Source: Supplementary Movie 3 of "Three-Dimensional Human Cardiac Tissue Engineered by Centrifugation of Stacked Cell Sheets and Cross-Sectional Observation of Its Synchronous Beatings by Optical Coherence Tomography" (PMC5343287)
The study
The authors differentiate human iPS cells (line 201B7) into cardiac cells (about 80% positive for cardiac proteins), harvest them as sheets from temperature-responsive dishes, stack the sheets with brief centrifugation, and image the living tissue in cross-section, without contact, by optical coherence tomography (OCT).

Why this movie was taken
It follows two stacked sheets on a polystyrene culture surface, on a 37°C hot plate, at 15 min and 45 min after centrifugation. It is a vertical section; grey is the OCT signal, with no fluorescent dye. Green is computed: it marks regions scored as beating, where the OCT signals 0.09 s apart correlate less than a set level. Recorded at 35 frames/s with the IVS-2000 system and shown at real-time speed. The printed arrows give a field 4.9 mm wide and 3.6 mm high. No clock is visible in the two frames checked, and where the recording changes from one time point to the other is not known.

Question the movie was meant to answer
Where and when does beating occur within the two stacked sheets, and how does it compare between the two times after centrifugation?

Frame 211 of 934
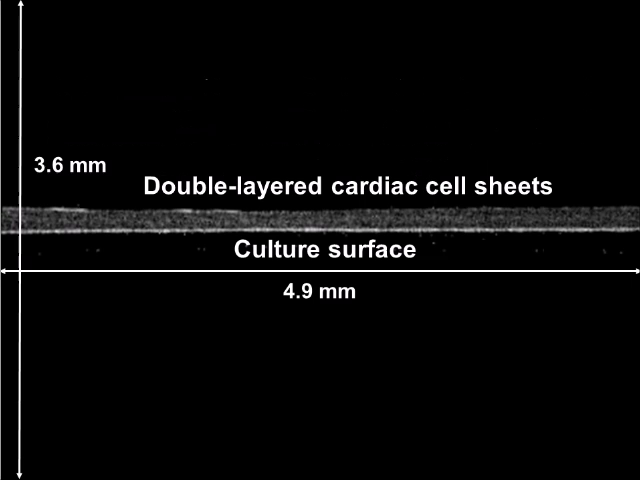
Two sheets of human iPS-derived cardiac cells lie stacked on polystyrene, and no part of this section is scored as beating at this moment. In such tissue, pacemaker-like cells depolarise spontaneously, gap junctions carry the action potential from cell to cell, and calcium entry with release from internal stores drives actomyosin shortening, followed by relaxation as calcium is cleared. About 80% of these cells express cardiac proteins; the remainder probably includes stromal-type cells that help hold a sheet together. Harvesting from temperature-responsive dishes generally spares cell-cell junctions and matrix, so each sheet can arrive electrically coupled within itself, whereas coupling between sheets must form anew. The experiment asks where and when each layer beats, 15 and 45 minutes after centrifugation.

Here the sheets form one continuous, fairly even band, roughly 0.15–0.2 mm thick by the printed scale, lying along the bright culture interface without an obvious gap. No seam separates upper from lower sheet, which suggests close apposition but cannot show junctions between them. Without any computed beating signal, the tissue may be resting between contractions, not yet beating, or moving below the correlation threshold; one frame cannot distinguish these, nor does it show which time point this is.

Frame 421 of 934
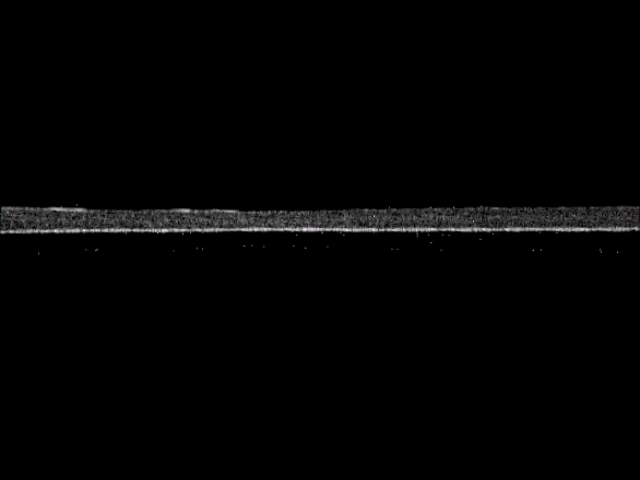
The stacked sheets cannot be followed over this stretch, because the labelled picture is a held image that restarts only at its end. Its lack of scored beating therefore says nothing about whether the cardiomyocytes were beating or resting, and its constant outline does not test whether the tissue stays attached.

In the first live frame, no region of either layer is scored as beating. The band has the same thickness, upper contour and contact with the culture surface as in the held picture, so this is probably the same recording and the centrifuged sheets lie flat on the plastic. A single quiet moment is unremarkable: in other human iPS-derived cardiac tissue, spontaneous beats are often a second or more apart and each contraction lasts only a fraction of a second, so this could simply be diastole.

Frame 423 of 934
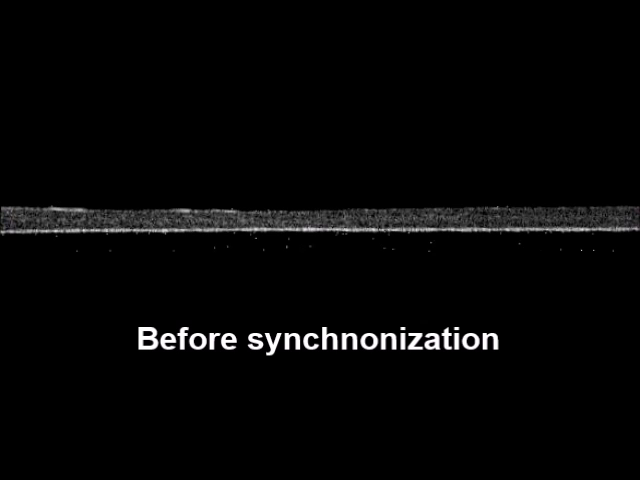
The tissue itself does not change over these two frames, about 0.06 s: neither sheet is scored as beating, and the band keeps its thickness and contour. A single relaxation phase between beats could easily span so short an interval. The fine scattering signal does differ between frames, so the live recording is now running.

What is new is the authors' label, "before synchronization", which probably marks the 15-minute recording. It implies that they judged the two sheets not yet to be beating in step, although these frames show no beats to compare. Each sheet would then follow its own pacemaker cells, because touching membranes do not pass current until connexin channels dock across the new boundary. In layered rat cardiomyocyte sheets, electrical coupling appeared about 40 minutes after layering, helped by gap-junction precursors already present at the cell surface (PMC3189561).

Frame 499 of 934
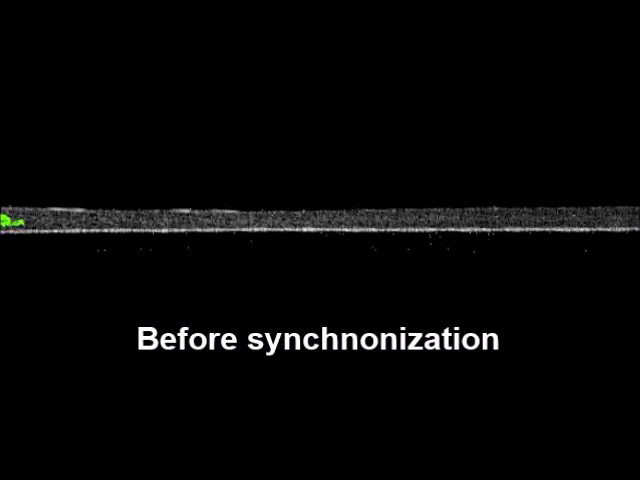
The tissue is beating: about 0.2 s into this roughly 2.2 s interval, cardiomyocytes at one end of the section begin to move, and motion reaches the other end about 0.23 s later, almost all of it in the lower half of the band. The last of it is gone within about 0.5 s of onset. All cells then rest for about 1.4 s, until a small patch at mid-depth becomes active at the same end that led the first beat. So pacemaking is intact at this stage.

The ordered spread, at roughly 3 cm/s, suggests that an action potential passes through gap junctions within one sheet, probably the lower, while the upper part stays largely unscored, as expected if the layers are not yet coupled. However, no seam marks the sheets, and the lower cells could also be tugging passive neighbours. A stretch about 0.8 mm long near the middle is hardly scored, yet the tissue beyond it moves, so current probably passes through or around cells that are non-myocytes or move below threshold.

The present patch could be the start of another beat or an independent local focus. Because the score detects motion, it cannot separate shortening from relaxation.

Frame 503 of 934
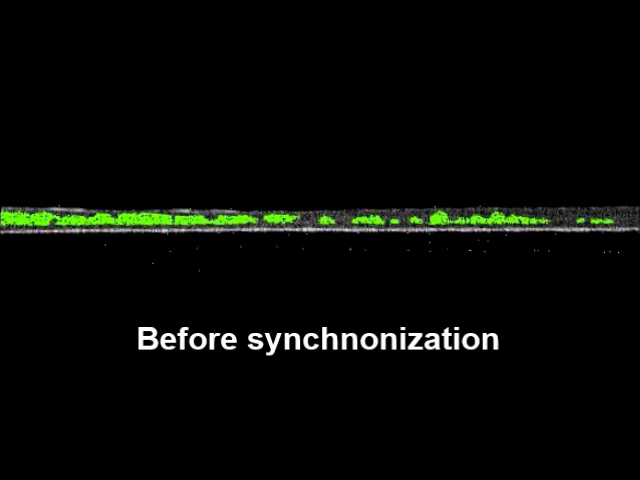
The patch at the end of the section was the start of another beat, not an isolated focus. Within about 0.06 s cardiomyocytes are moving along roughly 1.5 mm from that end, and by about 0.11 s activity is nearly continuous across that half and patchy across the rest. That early spread, at several centimetres per second, fits action potentials passing through gap junctions and is plausible for iPS-derived cardiac tissue; paced human iPS-cardiomyocyte monolayers have conducted at about 9–11 cm/s (PMC7844414). The score updates in jumps, so the speed is only approximate. A second group far along the section moves before the cells between them, so excitation probably also arrives from outside this plane or from another pacemaker site; uneven motion around the threshold could look similar.

Toward the starting end, activity fills much of the band's depth, leaving thin unscored margins; farther along it stays mostly in the lower half. The upper sheet may therefore be joining in this time, contracting itself or being pulled, and its motion has spread less far than the lower sheet's. The previous beat, confined mostly to the lower half, began about 2.0 s earlier from the same end, with none between.

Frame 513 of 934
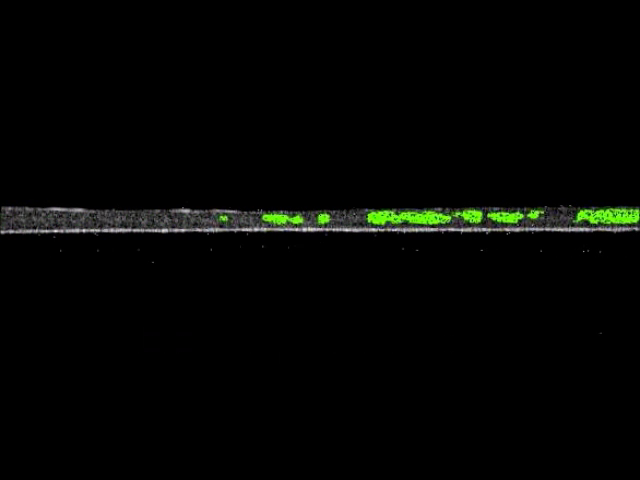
The beat crosses the whole section and then dies away in roughly the order it began. Within about 0.06 s cardiomyocytes are moving along nearly the full width, and by about 0.3 s the end that started first is still while the far half remains active. Local motion thus lasts a few tenths of a second, as expected for shortening followed by relaxation as calcium is cleared, although the 0.09 s comparison blurs its edges. This ordered delay strengthens the case for conducted excitation.

In the far half, activity begins mostly in the lower part of the band, then fills much of its depth, and the last moving patches lie towards the upper part. The upper sheet may therefore contract slightly later than the lower, consistent with weak coupling or separate pacing. Alternatively, cells near the free surface may simply move more, or recoil longer, than those anchored to plastic. The "before synchronization" label has gone, but this beat gives no sign that the layers have synchronised.

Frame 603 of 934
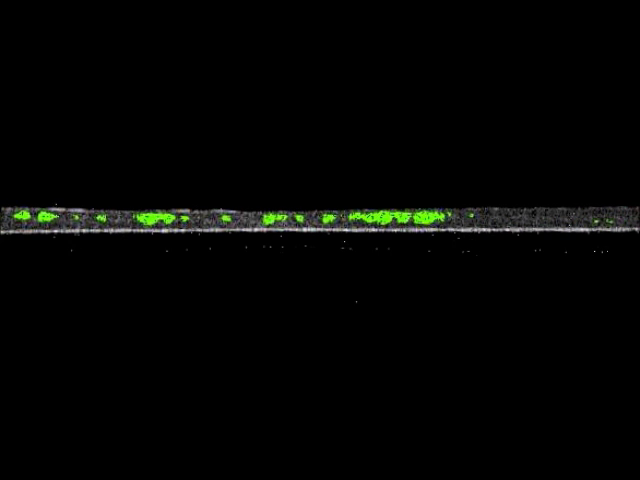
The two depths of the tissue beat in different patterns over these 2.6 s, which favours two sheets that are not yet firmly coupled. After the earlier beat dies away, at about 0.25 s, all cells rest for roughly 0.6 s. A second beat then starts at the same leading end and crosses the section in about 0.23 s, patchy and almost wholly in the lower half of the band; it ends without any broad motion above it. After another rest of about 0.6 s, the lower half beats again from that end, again crossing within about 0.23 s.

This time a second wave follows. About 0.25 s after the lower cells begin, larger patches at middle to upper depth start to move at the leading end, while lower cells farther along are still active. They have now spread over roughly two-thirds of the section, at near 1 cm/s, slower than the lower wave. Because the preceding lower beat had no such sequel, this is probably a separate activation of the upper sheet rather than relaxation of the same beat.

The lower half thus starts beats 1.3 and then 1.1 s apart, while broad upper motion recurs only after about 2.7 s. Gap junctions probably carry excitation within each sheet, each following its own pacemaker cells. Alternatively, coupling is so weak that only some lower beats excite the upper sheet, with a variable delay. Pulling between layers could blur which cells are active.

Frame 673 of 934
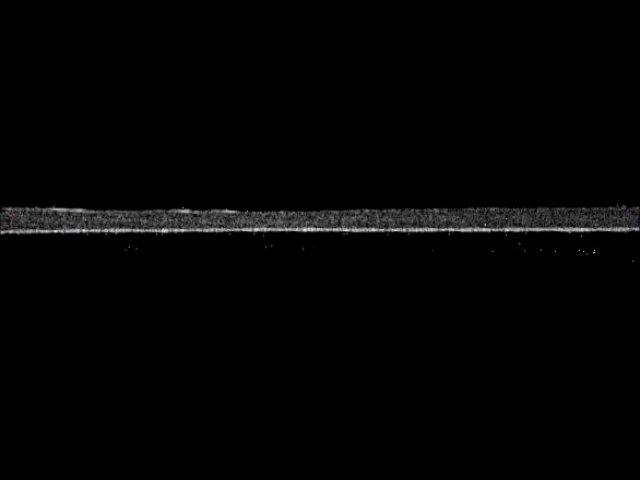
The upper wave finishes its crossing, and then both layers rest. About 0.3 s after motion covered two-thirds of the section, most of those cells are quiet and movement is concentrated in the half that had been still, again mostly at middle to upper depth. It narrows to the last millimetre or so and ends at about 0.5 s. This handover fits one excitation passing through gap-junction-coupled cells in one layer, probably the upper. Its speed, near 1 cm/s, is slower than that of the lower-half beats, so the two sheets differ in conduction as well as in timing.

From then on no motion is scored at any depth for about 1.5 s, as expected while pacemaker-like cells drift slowly back to threshold. The upper cells, whose last two beats were about 2.7 s apart, would not be due again. The lower cells have now been without a new beat for about 2.5 s, longer than any interval seen so far, so their rhythm is irregular; whether the upper beat delayed them, by current or by pull, cannot be told. The unchanged tissue outline suggests the same recording period continues.

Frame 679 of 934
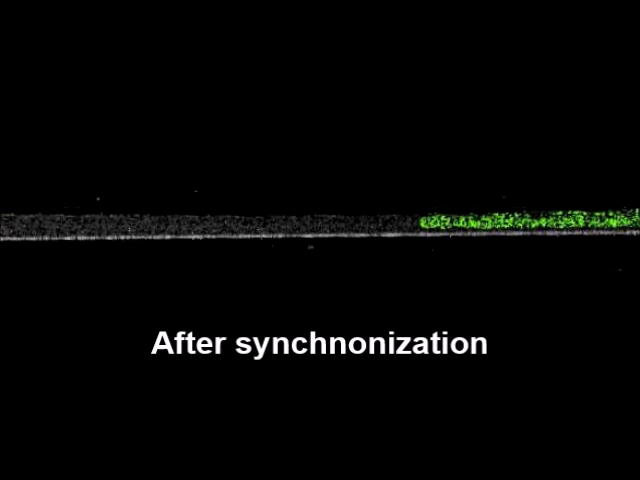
The two sheets now move together through their depth, as expected if they have become electrically coupled. The new "after synchronization" label, with a changed tissue contour and interface tilt, marks a switch to another recording, presumably the 45-minute one, so about half an hour separates these frames.

Cardiomyocytes along about 1.7 mm at one end are scored as beating from near the free surface almost to the plastic, while the rest is still. Both levels stop at nearly the same place, unlike the depth-restricted patches before. Probably connexin channels have docked between the sheets, letting an action potential in one excite the other and a single pacemaker region lead both.

One frame cannot show whether this edge is advancing or retreating, and mechanical pulling could also move both layers. The edge's sharpness may partly reflect motion starting or stopping during a line-by-line scan. The band remains similarly thick, so coupling need not involve visible compaction.

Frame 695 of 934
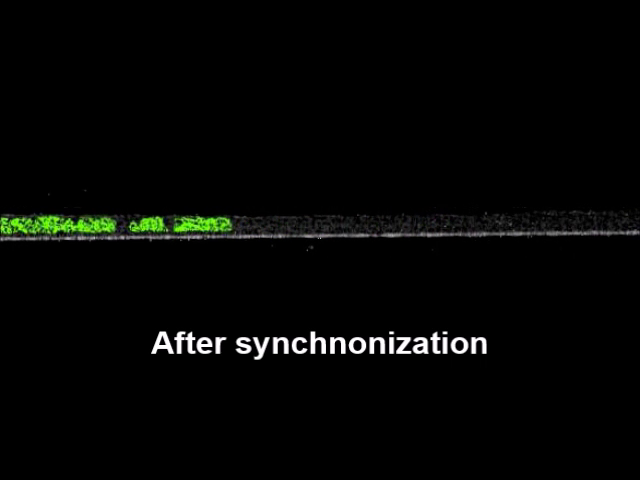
A contraction is now travelling the length of the section, with both levels of the tissue taking part together. The edge seen before was advancing: over about 0.45 s it crosses to the opposite end, and the cells that moved first fall quiet behind it. The front stays nearly vertical, spanning most of the depth with no visible lag between levels, as expected if current crosses the sheet boundary through new gap junctions and one pacemaker region drives both. Mechanical coupling may help, because pulling cannot be separated from activation here.

Each site moves for about 0.25 s, slightly stretched by the 0.09 s comparison. The front averages roughly 0.7 cm/s, slower than the 1–3 cm/s of the waves before synchronization, and it comes from the end opposite to the one that led those beats. Immature excitability, sparse connexins or intervening non-myocytes could explain the slow speed. An oblique section would make propagation appear faster, not slower. Synchronised layers therefore still do not beat all at once along their length.

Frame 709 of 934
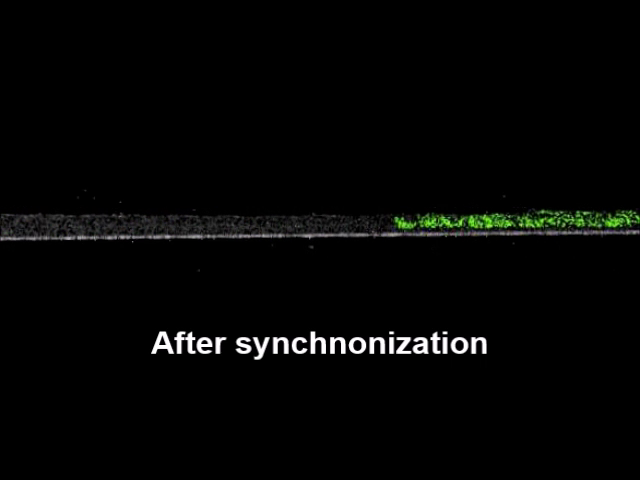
A second wave enters the section from the same end as the first, so one pacemaker region at or beyond that end probably drives both layers repeatedly. The first wave's tail clears the far end at roughly 0.6–1 cm/s. About 0.2 s into this interval, as the last cells there are finishing, cardiomyocytes at the starting end begin to move, and activity reaches about 1.9 mm inward by now, again through most of the depth with no consistent lag between levels.

The front passes similar positions about 0.86 s apart, which would mean roughly 70 beats per minute. The score cannot exclude that the second wave is relaxation of the same beat, but the roughly 0.6 s of local stillness between them favours a new one. The repeated slow speed, near 0.7 cm/s, suggests a property of the tissue, such as sparse or uneven coupling, rather than one faltering beat. Because crossing takes so long, one end contracts while the other rests.

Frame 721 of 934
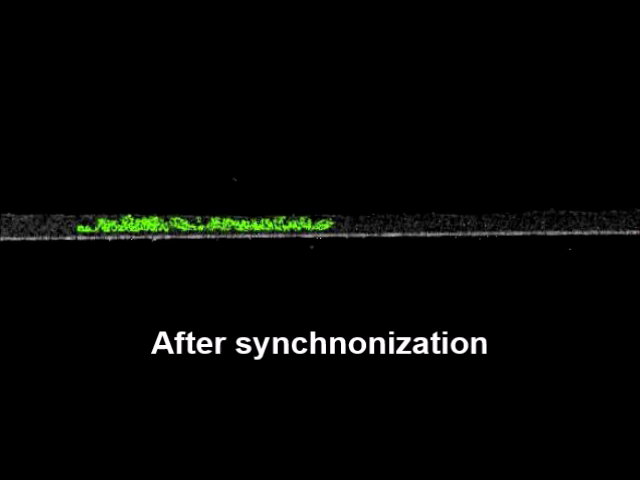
The second wave keeps travelling through both sheets in the same direction as the first, so excitation again seems to spread from one source at or beyond the starting end. Its front advances about 2.4 mm in 0.34 s, roughly 0.7 cm/s, and the cells behind it fall still at a similar rate. The front moves in uneven steps, but the score compares moments 0.09 s apart and can turn a smooth advance into jumps, so the steps need not mean that current waits at poorly coupled patches. Motion still fills most of the band's depth, with no consistent lead by either level.

At several moments the moving zone is split or thinned about 0.7 mm behind its front, and this gap travels with the wave rather than marking fixed inactive tissue. It is probably the brief pause at peak shortening, about 0.1 s after onset, with contracting cells ahead and relaxing cells behind. If so, each wave contains a complete beat, which weakens the idea that this second wave is only relaxation of the first.

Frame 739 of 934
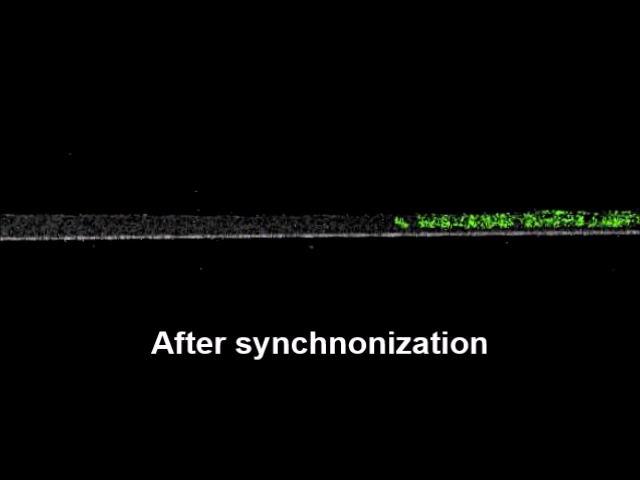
The synchronised sheets finish one beat and start another from the same end, so a single pacemaker region at or beyond that end still drives both layers steadily. The second wave reaches the far end within 0.09 s and its last motion is gone by about 0.34 s, when the third has already entered the section. The third front advances at about 0.7 cm/s and is now about 1.9 mm in, matching the second wave's position 0.86 s earlier. Equally spaced, similar waves support about 70 beats per minute and make alternating contraction and relaxation unlikely.

The still gap inside the second wave moves on with it at roughly 0.6 cm/s, briefly spanning the full depth, as expected if both layers pause together at peak shortening. Lower cells lead slightly at one front, but by only about 0.02 s, too little to establish a delay between the layers. Shared mechanical pull remains possible.

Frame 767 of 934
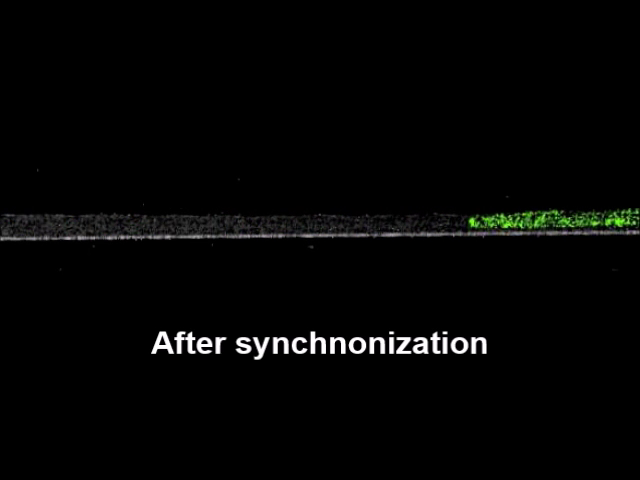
The coupled sheets complete a third beat and begin a fourth from the same end, so one pacemaker region at or beyond it still appears to drive both layers. The third wave crosses at about 0.7 cm/s, and the far end is quiet when the fourth is already about 1.3 mm in. Allowing for its travel time, this beat follows the last by nearly 0.9 s, keeping the rhythm close to 70 beats per minute.

The length of tissue moving at once varies between about 1.7 and 1.95 mm as the wave crosses, without a steady trend, and cells stay active for about 0.26 s. Onset and end of motion travel at the same speed, so neither conduction nor the duration of contraction changes detectably along the section.

The still gap again follows each local onset, by 0.11–0.14 s, and spans the depth, supporting a shared pause at peak shortening. No consistent delay separates upper from lower cells, though mechanical pull could still contribute to this agreement.

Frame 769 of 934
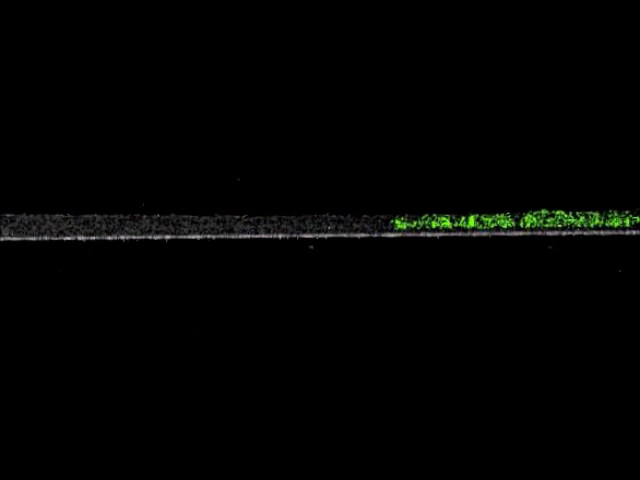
The fourth beat spreads into resting tissue, recruiting cardiomyocytes along another 0.6 mm or so while cells back to the starting end are still moving. Both levels of the band are involved over this new stretch, with no clear lead by either, so current passing between the sheets, shared mechanical pull, or both, still keeps the layers together.

The advance comes as one jump within about 0.03 s, after which the front holds its place. A wave at 0.7 cm/s would cover that distance in about 0.09 s, the interval used to score motion, so the jump probably reflects how the score updates rather than a burst of fast conduction.

A narrow still break now lies about 0.95 mm behind the front, or roughly 0.14 s after local onset, consistent with the pause at peak shortening.

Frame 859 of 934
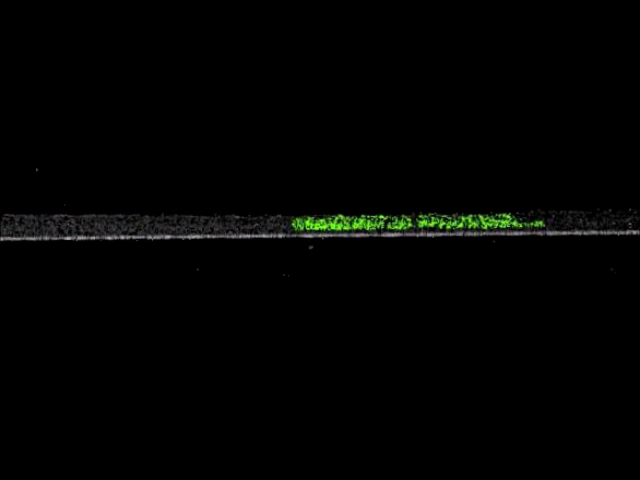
The coupled sheets keep repeating one conducted beat. The fourth wave leaves at the far end, a fifth and sixth cross, and a seventh is now about 2.7 mm in. All enter from the same end, so one pacemaker region at or beyond it probably still leads both layers, with no reversal, dropped beat or competing focus.

At matching phases each front lies slightly farther along: about 1.9, 1.9, 2.2 and 2.7 mm. Timed along the whole section, the beats come about 0.86, 0.81 and then 0.79 s apart, so the rate rises from about 70 to 75 per minute. Conduction speed and local contraction time stay the same, so this is a change in pacing rather than in spread, perhaps as pacemaker cells recover or warm. The change is small, and ordinary beat-to-beat variation could also produce it.

The still gap keeps trailing the front by 0.8–0.9 mm, consistent with repeated shortening, pause and relaxation. Lower cells now finish slightly last, but upper patches lingered in the preceding wave, so neither layer consistently lags.

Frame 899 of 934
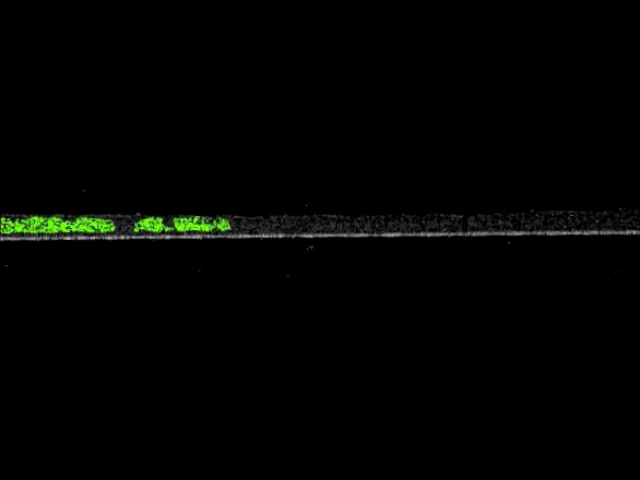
The coupled sheets finish the seventh beat and conduct an eighth the same way, so one pacemaker region at or beyond the starting end still leads both layers. The seventh wave reaches the far end within about 0.37 s, and as its last motion there fades, at both levels, the eighth is already about 1 mm in. This next front advances at roughly 0.7 cm/s and has now reached the far end, leaving nearly two-thirds of the section at rest.

The two waves are about 0.80 s apart, near 75 beats per minute, so the quicker rhythm reached in the preceding beats is kept rather than returning to 0.86 s.

The length of tissue moving at once varies between about 1.7 and 1.9 mm with no steady change, and onset and end travel at the same speed, so conduction and contraction time remain even along the section. The still gap spans the depth, consistent with both layers pausing together at peak shortening.

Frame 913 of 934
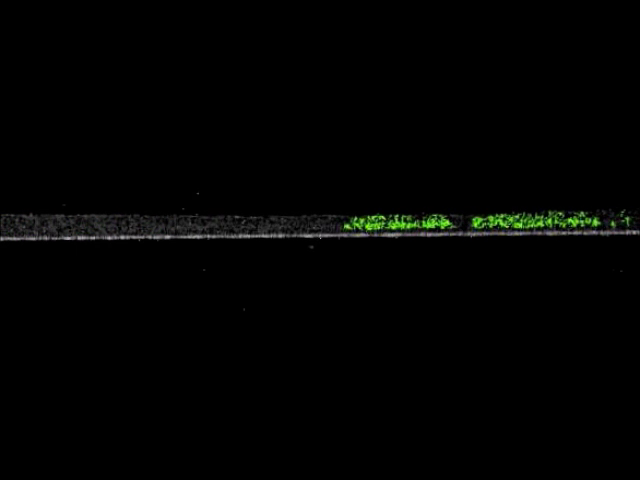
The coupled sheets finish the eighth beat and launch a ninth from the same end, so one pacemaker region at or beyond it still appears to lead both layers. The eighth wave's tail retreats at about 0.67 cm/s. While the last cells at the far end are still moving, those at the starting end contract again, having had roughly half a second of stillness to recover excitability. Gap-junction conduction probably then carries the ninth front to about 2.3 mm, at roughly 0.7 cm/s.

Allowing for travel time, the seventh to ninth beats are about 0.80 s apart, near 75 per minute, so the quickened rhythm now holds over several beats.

Cells at the starting end are fading after at least 0.26 s, and a still gap reappears 0.8–1.0 mm behind the front, at the expected peak-shortening delay. Upper and lower cells show no consistent lag, in contrast to the earlier recording, although mechanical pulling cannot be excluded as part of that agreement.

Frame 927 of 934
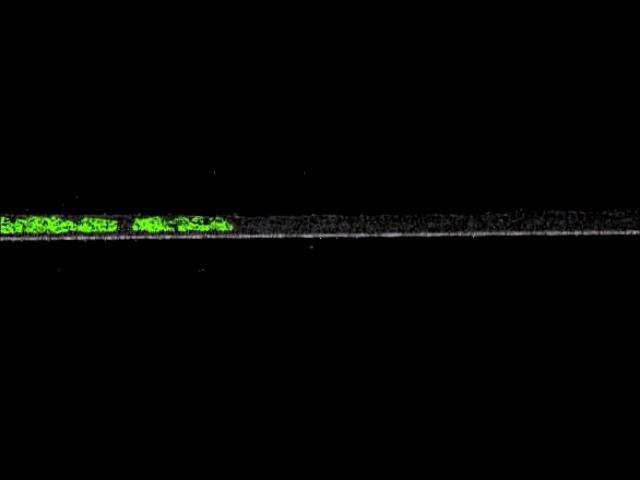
The ninth beat crosses the rest of both sheets and reaches the far end, repeating the path of every synchronised beat before it. The front averages about 0.66 cm/s, and cardiomyocytes about 3 mm in move for roughly 0.25 s before resting. The starting end has now been still for nearly 0.4 s; at the recent 0.8 s spacing, another beat is not yet due, so its absence is not a missed beat. The still gap briefly closes, then reappears 0.5–1.0 mm behind the front, again consistent with a pause at peak shortening.

Across the movie, beating changes from irregular waves that involve the lower half alone or the two depths out of step, to regular waves that involve both levels together. New gap junctions between the sheets probably let one pacemaker region lead both. The slow wave itself is hard to explain by pulling alone, but one layer could still be partly tugged by the other; testing electrical coupling would need voltage or calcium recordings, or a gap-junction blocker.

